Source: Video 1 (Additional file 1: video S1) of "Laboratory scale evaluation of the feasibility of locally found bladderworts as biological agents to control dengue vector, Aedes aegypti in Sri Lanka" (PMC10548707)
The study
The authors put Aedes aegypti larvae from a laboratory colony in water with pieces of bladderwort, an aquatic carnivorous plant with small suction traps (bladders), and follow larval survival. Two field-collected bladderworts are compared, Utricularia aurea and an unidentified Utricularia species, with early and late instar larvae.

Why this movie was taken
To record the behaviour of the plant's traps with larvae present. It shows U. aurea with third-instar larvae. The largest bladders of this species measure about 0.8–1.0 mm. For such recordings 5–10 bladders were kept in the field of a compound light microscope with a colour camera and filmed for 2 h. It is ordinary transmitted light, with no stain or fluorescent marker described; single panel. The file is a short, edited video, so cuts or changes of view and lighting are possible; the playback speed is not stated. No clock or scale bar is visible in the frames supplied.

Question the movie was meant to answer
What happens, if anything, between the bladders and the larvae around them, and where on the plant?

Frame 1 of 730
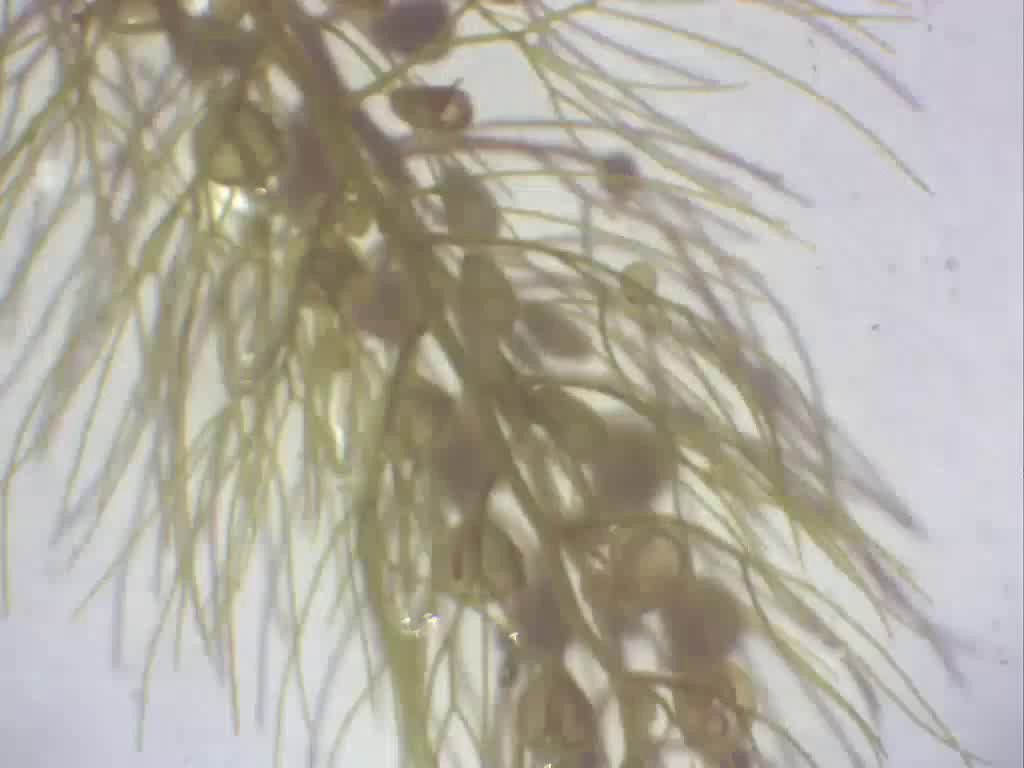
The shoot is a rootless, floating stolon of *Utricularia aurea*, whose finely divided leaves both photosynthesise and carry the traps: the rounded, stalked bladders clustered among the leaf segments close to the main axis. From work on other bladderworts, glands pump water out of each bladder, so the lumen falls below ambient pressure and the thin elastic walls bend inward, storing energy. When prey touches the trigger hairs near the mouth, the door buckles inward, and water and prey are sucked in within about a millisecond. The door then reseals, enzymes digest the catch, and pumping resets the trap over tens of minutes. The prey supplies nitrogen and phosphorus, which are scarce in the plant's water.

The experiment asks whether this mechanism can take third-instar *Aedes* larvae. These are several millimetres long, so a bladder of 1 mm or less probably cannot swallow one in a single stroke; a trap might instead grip the head or tail end.

The shoot looks intact, with many bladders in place. Some are translucent, others darker, which could mean pigment, age, old contents or overlap. I cannot identify a larva or a capture with confidence, and a still frame does not show which traps are set.

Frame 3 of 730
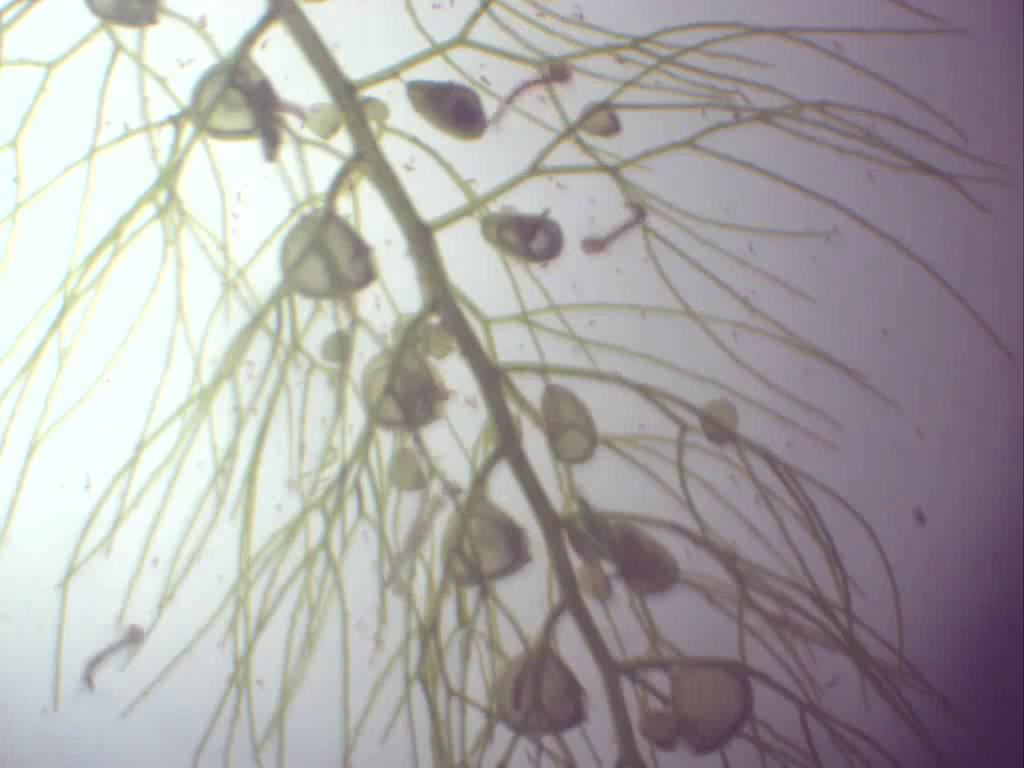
The bladders now share the water with slender animals that have a rounded head and a tapering body, very probably the *Aedes* larvae. At least three lie among or beside the leaf segments. A cut to a differently spread and lit view separates the frames, so none of the rearrangement is plant movement.

The larvae are longer than the largest bladders, but only by about a third to a half. If those bladders are 0.8–1.0 mm, the larvae are roughly 1.1–1.5 mm, which suits a very young instar better than the stated third; fourth instars reach about 4 mm (PMC6803745). My earlier note's size argument therefore looks too strong: these bodies are narrow and flexible enough that a trap could probably draw in much or all of one.

One larva's narrow end meets a dark bladder beside the main axis, and a dark, elongated body projects from another bladder across the axis. Either could be partly captured prey, but overlap or chance contact would look the same. I saw no trap fire. The small, pale bladders are probably immature; the darker ones may hold prey or simply be pigmented.

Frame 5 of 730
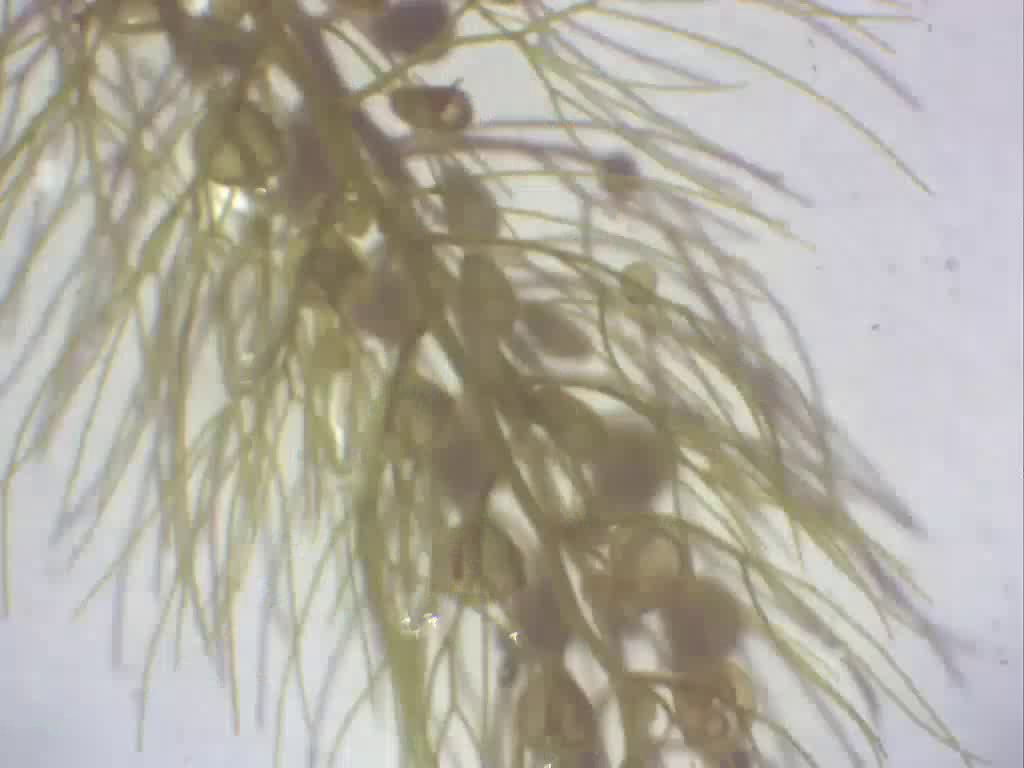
Nothing has changed on the plant: this is the opening shot again, practically identical to the first frame, with every bladder and leaf segment in the same place and posture. The traps look plump and unbroken, as they did at the start, but that does not show whether any has fired, because suction can be restored after a stroke.

No larva can be recognised in this shot. They may be hidden among the more bunched leaves, out of focus or not yet added. As the cut replaces the view between one frame and the next, their absence says nothing about capture, and the two suspected contacts stay open.

Many blurred dark discs are probably shadows or out-of-focus images of bladders, so they are not extra or prey-filled traps.

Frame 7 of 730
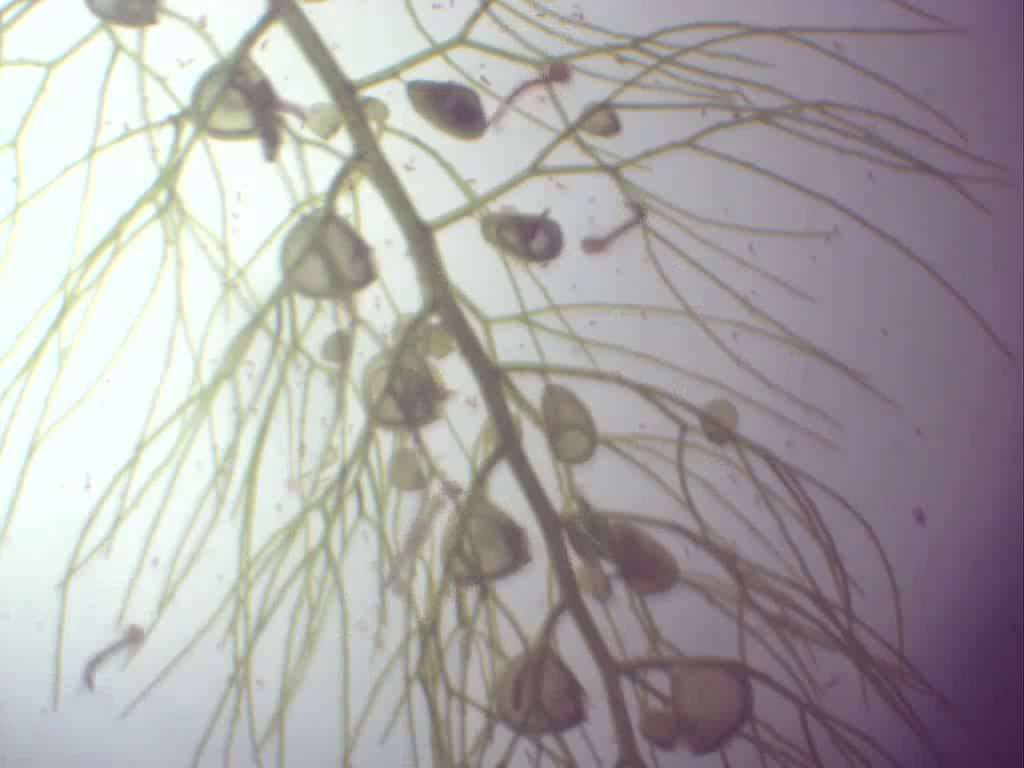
The larvae are again among the traps, in almost the same postures as when first seen, and the two suspected contacts are back in view. One larva's narrow tail end still meets the dark bladder beside the main axis while its rounded head points away into open water. *Utricularia macrorhiza* is known to hold third instars by the tail siphon without swallowing them (PMC7175535), so a tail-first grip is possible. Overlap or a brush would look the same, and two nearly identical views cannot show that the tail is fixed. Across the axis, the dark, elongated body still projects from the side of a large bladder whose lumen is otherwise pale, with a thinner strand beside it. It could be a partly engulfed larva, debris or an overlap.

Two other larvae, one near the ringed bladder and one beyond the leaf tips, look free. Their return shows that their disappearance in the last note reflected the cut, not capture. Most other traps look empty or translucent. I saw no struggle or suction stroke, so any capture probably preceded this shot.

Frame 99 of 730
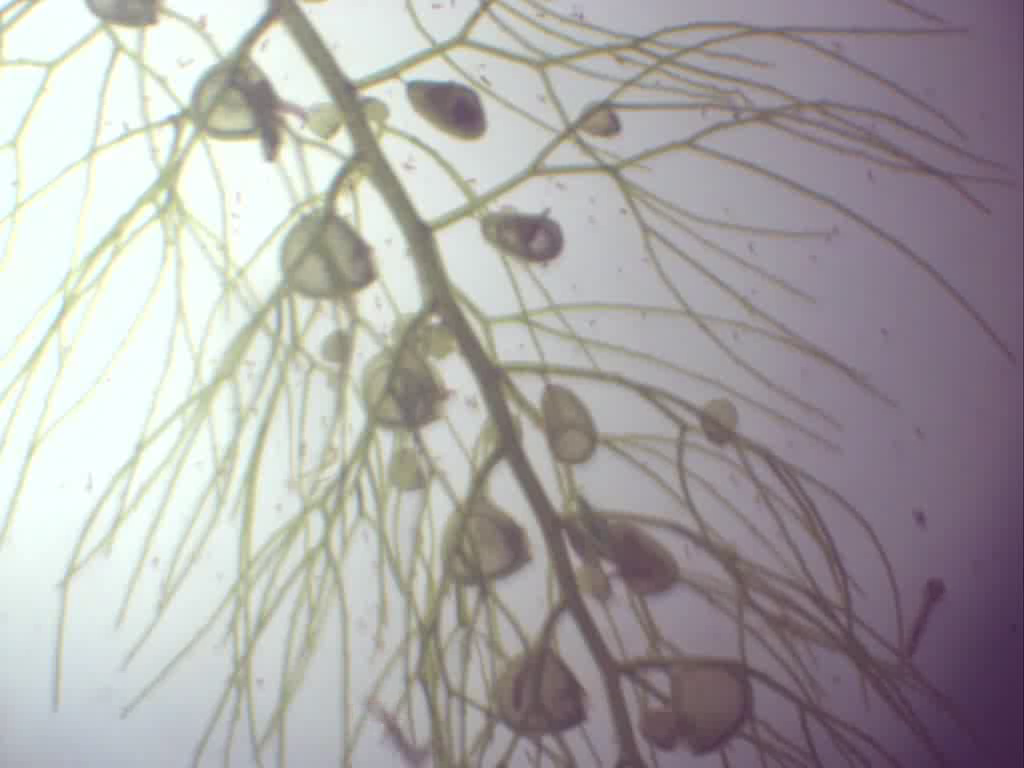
The larvae are swimming freely among the traps, and none is visibly caught in this interval. The one whose tail met the dark bladder moved off almost at once, and nothing restrained it, so that contact was only overlap or a brush. The bladder stays just as dark without it, so its darkness comes from pigment, older contents or its wall.

Across the axis, the dark body projecting from the large pale bladder, and the thin strand beside it, keep the same place and shape while the free larvae bend and travel. This fits a dead or exhausted larva wedged in the trap, though attached debris would be just as still.

Larvae also pass close to other bladders, including one near the oval trap by the axis, without any lasting change in those traps. Proximity is probably not enough: in other bladderworts prey must disturb the trigger hairs at the mouth of a trap that is set.

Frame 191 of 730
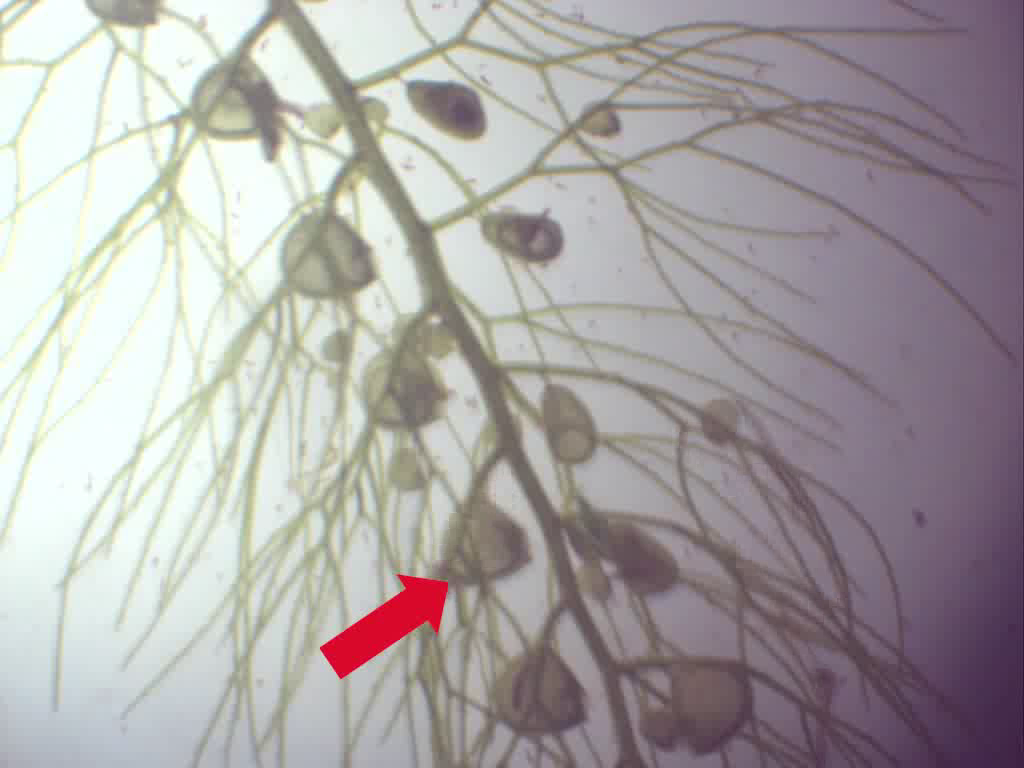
A larva is now exploring the surface of one large trap beside the main axis, the bladder the authors mark with an arrow, but no capture is visible yet. It arrives stretched out from the neighbouring bladder toward the marked trap's stalk, bends against the trap's upper side, and then seems to lie across it, with a dark end, probably the head, at the far margin. This is probably browsing: *Aedes* larvae are known to scrape food from submerged surfaces, which could bring their mouthparts or bristles against a trap's trigger hairs.

The bladder keeps its outline throughout, and the larva changes position in steps, so it appears to be moving itself rather than being sucked in. A trap stroke would be too fast to see here, however, and overlap could hide the mouth.

Other larvae still cross the leaves freely, while the dark body on the large bladder farther along the axis remains motionless.

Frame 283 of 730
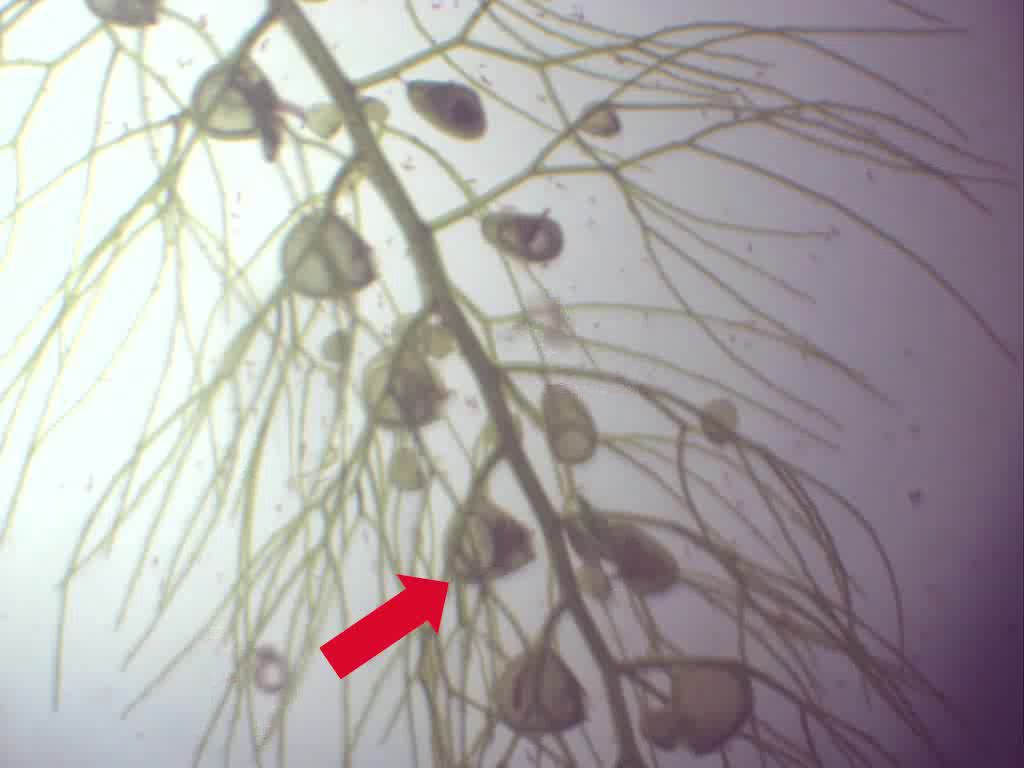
The marked trap has very probably captured the larva that was exploring it, and swallowed it whole. The larva first crosses the trap's face and rears up beside the stalk. It then arches over the upper side and lowers its darker head end to the bristled, axis-facing margin, where the trap's mouth probably lies. It keeps this pose almost unchanged from about frame 211 to 243, as expected of a larva scraping food there. By frame 245 its whole outside body is gone, and a dense dark mass fills the axis-facing part of the bladder. That mass stays put while other larvae keep swimming and curling, which fits a body folded inside the lumen better than a larva resting behind the trap.

The disappearance within two frames, after long contact at the mouth, is what a suction stroke set off by disturbed trigger hairs would produce. The head's position makes a head-first entry likely, as in most captures filmed in *U. australis* (PMC5431978), though the stroke itself is not resolved. A narrow, flexible body could fold to fit a trap shorter than itself, supporting my revised size argument.

Another larva touches the dark trap farther along the axis and leaves, so contact alone does not ensure capture. Digestion would be much slower and is not visible here.

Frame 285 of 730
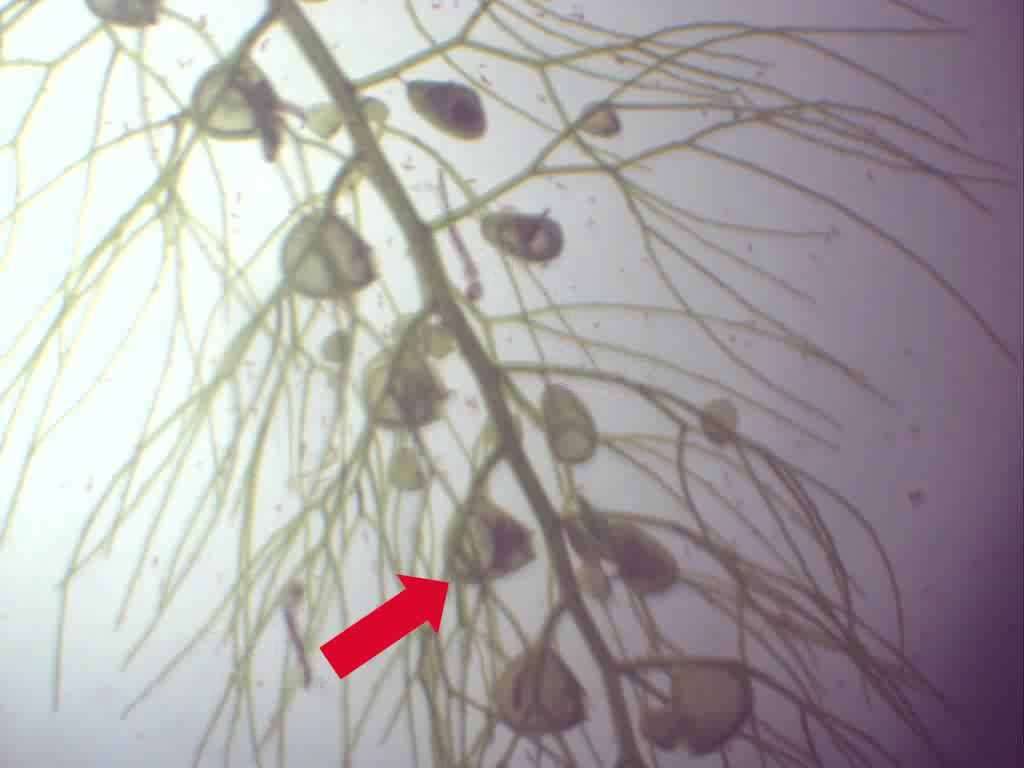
The marked trap keeps its catch, with no sign of release: the dense mass still fills the axis-facing part of the bladder, and no larval body projects from it. This supports the capture reading, because the free larvae change posture and place over the same short interval. The door has probably resealed behind the prey, though it is not resolved here. The mass shows no clear movement, but the interval is too short to tell whether the larva is dead, tightly packed or only briefly still.

Beyond the leaf segments, a larva curled into a ring straightens out. Another, blurred by motion beside the axis, now lies stretched along it near the ringed bladder. *Aedes* larvae are known to swim by flexing the body from side to side, which could explain both. Neither is held by a trap, and no other bladder gains a new dark mass, so capture remains local to the marked trap.

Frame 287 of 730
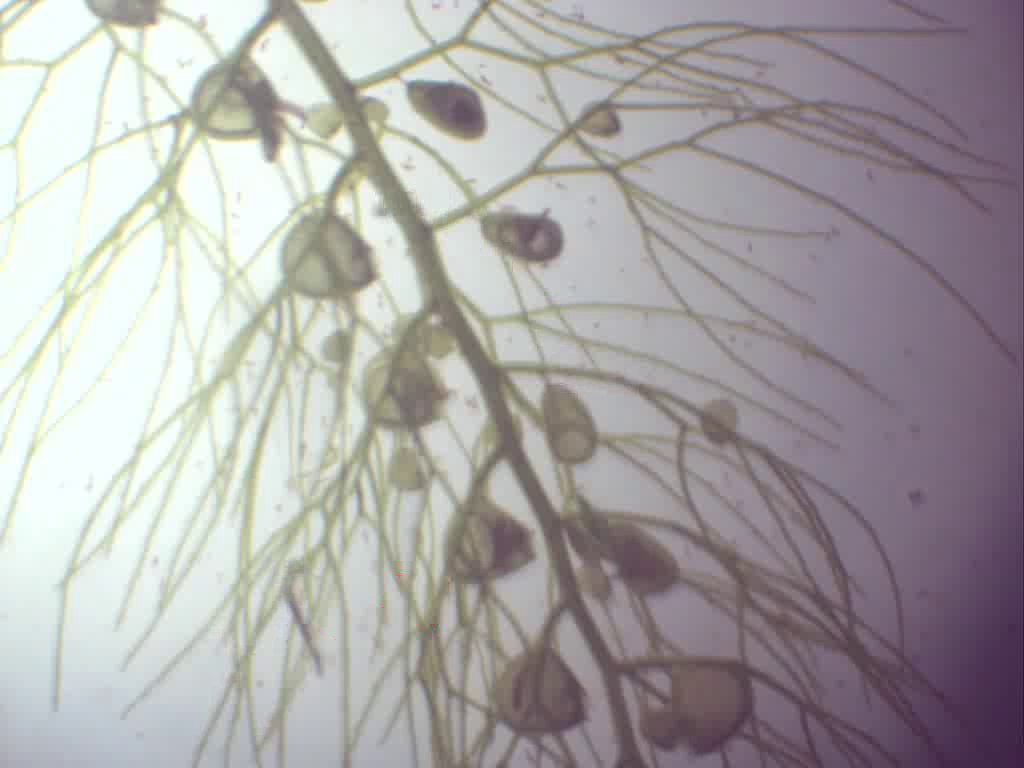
The marked trap still holds its probable catch: the dense mass keeps the same shape and place in the axis-facing part, and no body projects from it. The next bladder up the axis is also darker on that side, though less so, which suggests that some of the darkness could be trap wall or older contents. The stronger evidence for capture therefore remains the sudden loss of the larva outside. No struggle or digestion can be seen over so short an interval.

The larva that lay along the axis near the ringed bladder has left that spot. A small dark fragment now shows on the opposite side of the axis, so it may be passing behind the stem, or it may have swum out of sight. The ringed bladder keeps its pale opening and outline and shows no new contents, which argues against a second capture. Beyond the leaf segments, the free larva shifts only slightly and stays nearly straight, probably resting between swimming bouts.

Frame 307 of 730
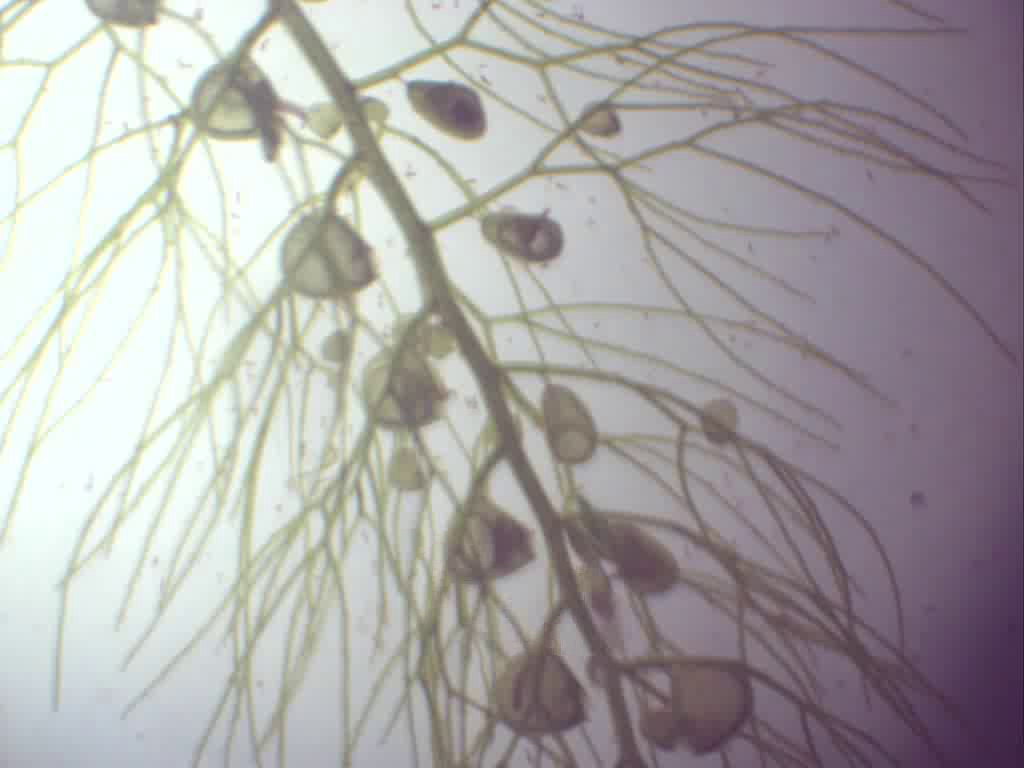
The free larva beyond the leaf segments ends its rest and swims back in among the traps, bending alternately as it goes. It folds from nearly straight into a hook and then an S, passes along the lower margin of the marked trap, appears tightly curled between that trap and the next one down, and reaches the main axis. This supports the earlier reading of straight postures as rests between flexing bouts.

The larva overlaps or brushes the marked trap without being held. Its mouth may not have been touched, but a recently fired trap would also be a weak threat, since glands need time to restore suction. The dense mass stays in place throughout, so the probable catch is retained.

A dark body now overlaps the small pale trap across the axis. It is probably the same larva passing behind the stem, and is not evidence of a second capture.

